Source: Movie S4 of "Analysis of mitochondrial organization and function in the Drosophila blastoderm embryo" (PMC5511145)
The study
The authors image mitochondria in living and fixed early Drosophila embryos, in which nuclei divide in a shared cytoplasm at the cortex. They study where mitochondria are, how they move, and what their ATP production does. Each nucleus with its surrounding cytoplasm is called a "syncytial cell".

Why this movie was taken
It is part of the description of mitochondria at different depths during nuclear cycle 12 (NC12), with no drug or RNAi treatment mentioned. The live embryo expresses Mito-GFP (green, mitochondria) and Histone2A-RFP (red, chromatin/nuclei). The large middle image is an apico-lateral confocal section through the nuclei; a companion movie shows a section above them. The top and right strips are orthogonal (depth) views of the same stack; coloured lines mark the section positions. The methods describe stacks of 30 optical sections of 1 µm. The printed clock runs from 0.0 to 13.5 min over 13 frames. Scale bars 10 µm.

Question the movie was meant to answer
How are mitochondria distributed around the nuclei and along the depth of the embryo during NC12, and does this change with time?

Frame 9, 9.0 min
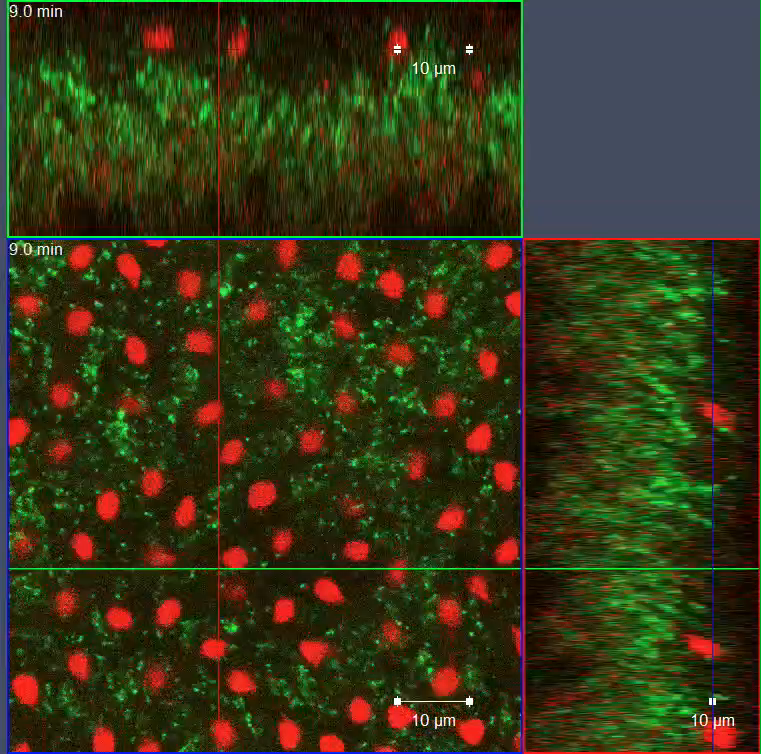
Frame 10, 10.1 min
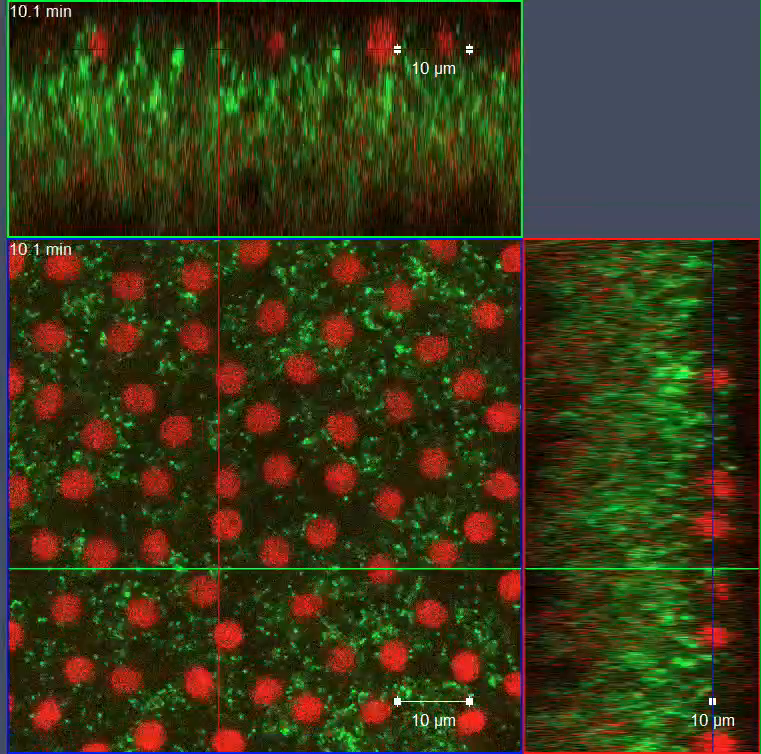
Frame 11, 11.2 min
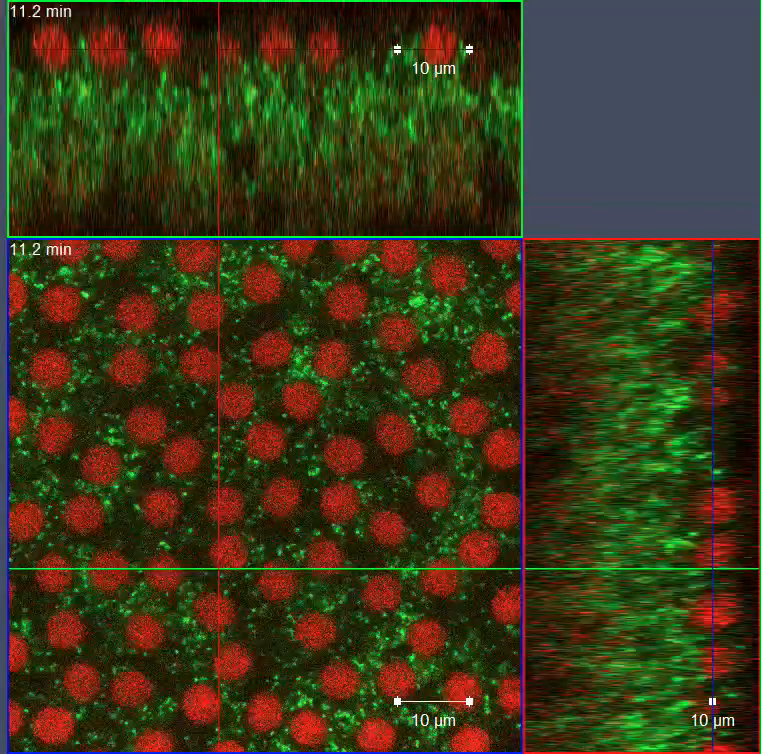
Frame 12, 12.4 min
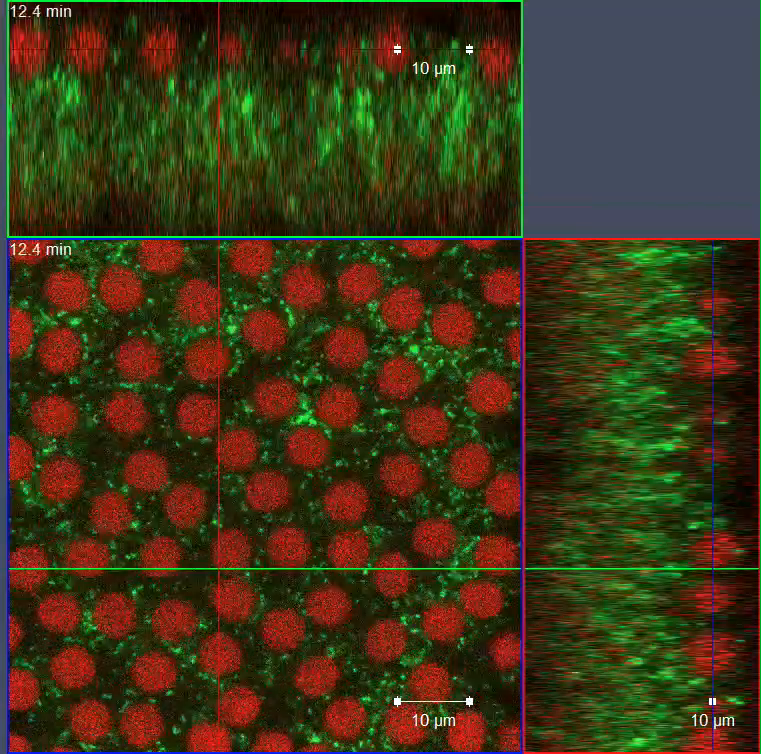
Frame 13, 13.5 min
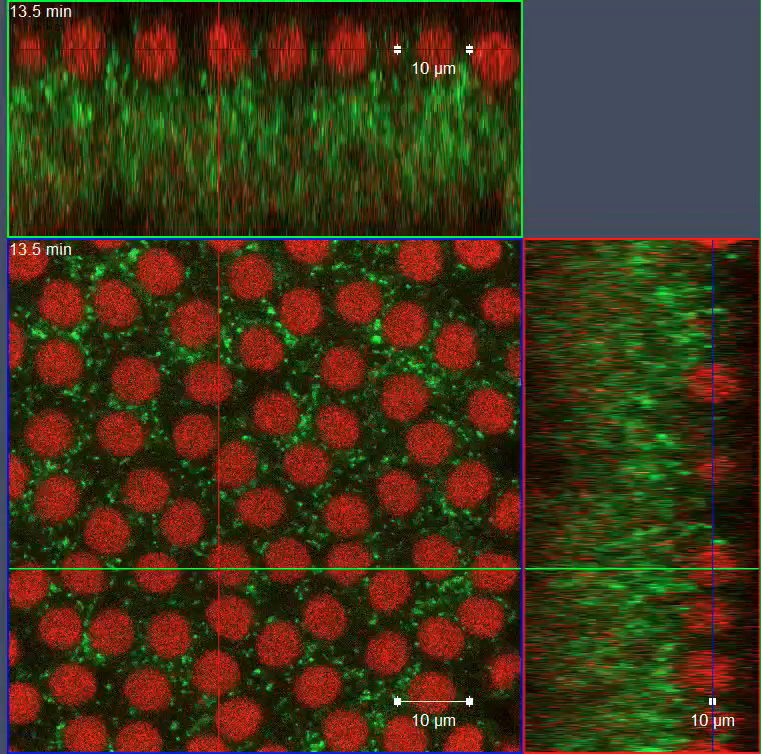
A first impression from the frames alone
Gaps between sisters stay nearly free of mitochondria for at least 4.5 min after segregation. Frames: the space between sister nuclei opens without Mito-GFP at anaphase and telophase. It is still dark at 13.5 min, when nuclei are swollen and mitochondria have gathered elsewhere beside them; earlier measurements gave about 2-3% bright mitochondrial area there against 9-14% in non-sister gaps. Known: dense microtubules and membranes around the semi-closed fly spindle can exclude organelles, but the spindle itself should be disassembled by then. Inference: either a midzone remnant (membrane, microtubules or a new furrow) keeps organelles out, or lateral spread is too slow to refill the gap. The division axis would then be recorded in the next cycle's organelle map, so sisters would start NC13 with one-sided mitochondrial supplies. The background does not describe this.

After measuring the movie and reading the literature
Gaps between sister nuclei stay short of mitochondria
In one fly embryo, the space between two newly divided sister nuclei holds about half as much bright mitochondrial area as the space between unrelated neighbours at first, and about a quarter as much two to four minutes later.

The cause of this pattern could not be tested: there is no microtubule, ER or membrane marker, no full stack and no second embryo. The one daughter pair in Movie S2 has mitochondria on the shared border, which speaks against a general rule.

When nuclei divide in the fly blastoderm, the daughters move about 10 um apart and then swell in place. The claim that mitochondria stay out of the space between them depends on knowing which nuclei are sisters, and the field jumps by up to 9 um between frames. I registered the frames, assigned anaphase figures to pairs, and followed about 20 pairs to the end.

In this embryo the observation holds. Bright mitochondria cover 2.5-4.7% of sister gaps and 8.8-12.9% of non-sister gaps. The difference is marginal at 9.0 min (p=0.05) and clear from 10.1 min. Compared with similar gaps touching the same nuclei, the sister gap is poorer in 15 of 19, 15 of 18, then 18 of 18 pairs at each of the last three times. Random neighbours do not reproduce it, and red haze does not differ significantly. 'Nearly free' is too strong: 42% of sister gaps hold at least 3% bright area at the end, and about a fifth of non-sister gaps are also dark.

The pattern is not just a fading trace. At 9.0 min mitochondria are equally sparse toward and away from the sister; later the far side has about 3-6 times more, while non-sister gaps gain mitochondria and sister gaps do not. In the more apical plane of the same stack (Movie S3) the deficit lasts to 12.4 min and is lost at 13.5 min. The depth strip crosses only one to three sister gaps per frame.

The likeliest account is passive: the spindle body excludes organelles, as shown for ER in fly embryos, and mitochondria barely move sideways over minutes. The later build-up needs something more, such as compression by swelling nuclei or supply along asters. The reader's slow-spread idea therefore has indirect support; the midzone-barrier idea has none that is direct.

The source paper prints panels where the gaps can be seen (Fig. 3A) but counts only apical puncta, and in the parts I read does not compare sisters with non-sisters. What remains new is that comparison and the one-sidedness building after telophase. Effects on the daughters are untested.

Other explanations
1) One-sided supply (about 22%): asters at the old poles, or vertical return along microtubules at old cell borders, bring mitochondria to the other sides. For: one-sidedness builds after telophase; the paper finds mainly apico-basal movement on microtubules. Against: nothing measured excludes it; there is no tubulin marker.
2) Midzone remnant or new membrane keeps mitochondria out (about 13%). For: diffuse apical signal is lower between sisters at f10-f11 (16.8 vs 21.2, 15.5 vs 20.0), which fits a cleft; ER reporters gather at the telophase midbody. Against: that apical difference is gone by f12 and the apical mitochondrial deficit by f13; red haze at the nuclear plane is normal. No marker tests it.
3) Depth effect (about 6%): mitochondria merely lie deeper under the old spindle. The depth strip has only 1, 2 and 3 sister gaps at f11, f12, f13; #17 at f13 is dark to roughly 12 um, others overlap non-sister gaps, and deeper levels converge. The reader's condition 'only in this one plane' is not met up to f12 (two planes), but at f13 the more apical plane shows no difference.
4) Mispairing, geometry, regional brightness or display scaling (about 4%): width-matched gaps, same-nucleus comparison and fake matchings argue against it.

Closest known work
Nearest, opened: PMC5511145 (source). Same embryo type and probably the same movie; lateral immobility and same-side inheritance lead one to expect slow refilling. Left as new: the sister/non-sister measurement, its 4.5 min duration in this plane, and the one-sidedness that builds after telophase.
PMC9671068 (opened, keyword passages): in syncytial fly embryos ER surrounds the spindle and is excluded from its body, the excluded area matching the spindle; ER reporters localise to the telophase midbody. Same: organelle exclusion by the spindle body. Differs: ER, not mitochondria; no sister-gap persistence in the passages read.
Seen only as search results, not opened: PMC4331435 and PMC6932760 (ER and Reticulon in fly mitosis), PMC10911390 (aster positioning in fly explants), PMC12339001 (mitochondrial partitioning in mouse zygotes), PMC4228054 (Myo19). Their titles and openings do not mention this comparison.
Seven searches found no report of mitochondria-poor gaps between sister nuclei in the next interphase; this covers only openly licensed papers matched by title or abstract.

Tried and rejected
First nearest-neighbour tracking from f9 gave zig-zag paths because of field shifts and was replaced by registration. First script failed on an import. Gap width, local brightness, arbitrary pairing and missing red cytoplasm were tested and do not explain the difference.
Results against or not supporting the reading: only marginal difference at f9 (p=0.05), no polarity at f9, no apical difference at f13, many non-empty sister gaps, Movie S2's pair. The depth strip has too few sister gaps for statistics. NC12 interphase also has 23-33% dark gaps at f1-f4, but NC11 sisters are unknown, so neither persistence for a whole cycle nor its absence is shown.

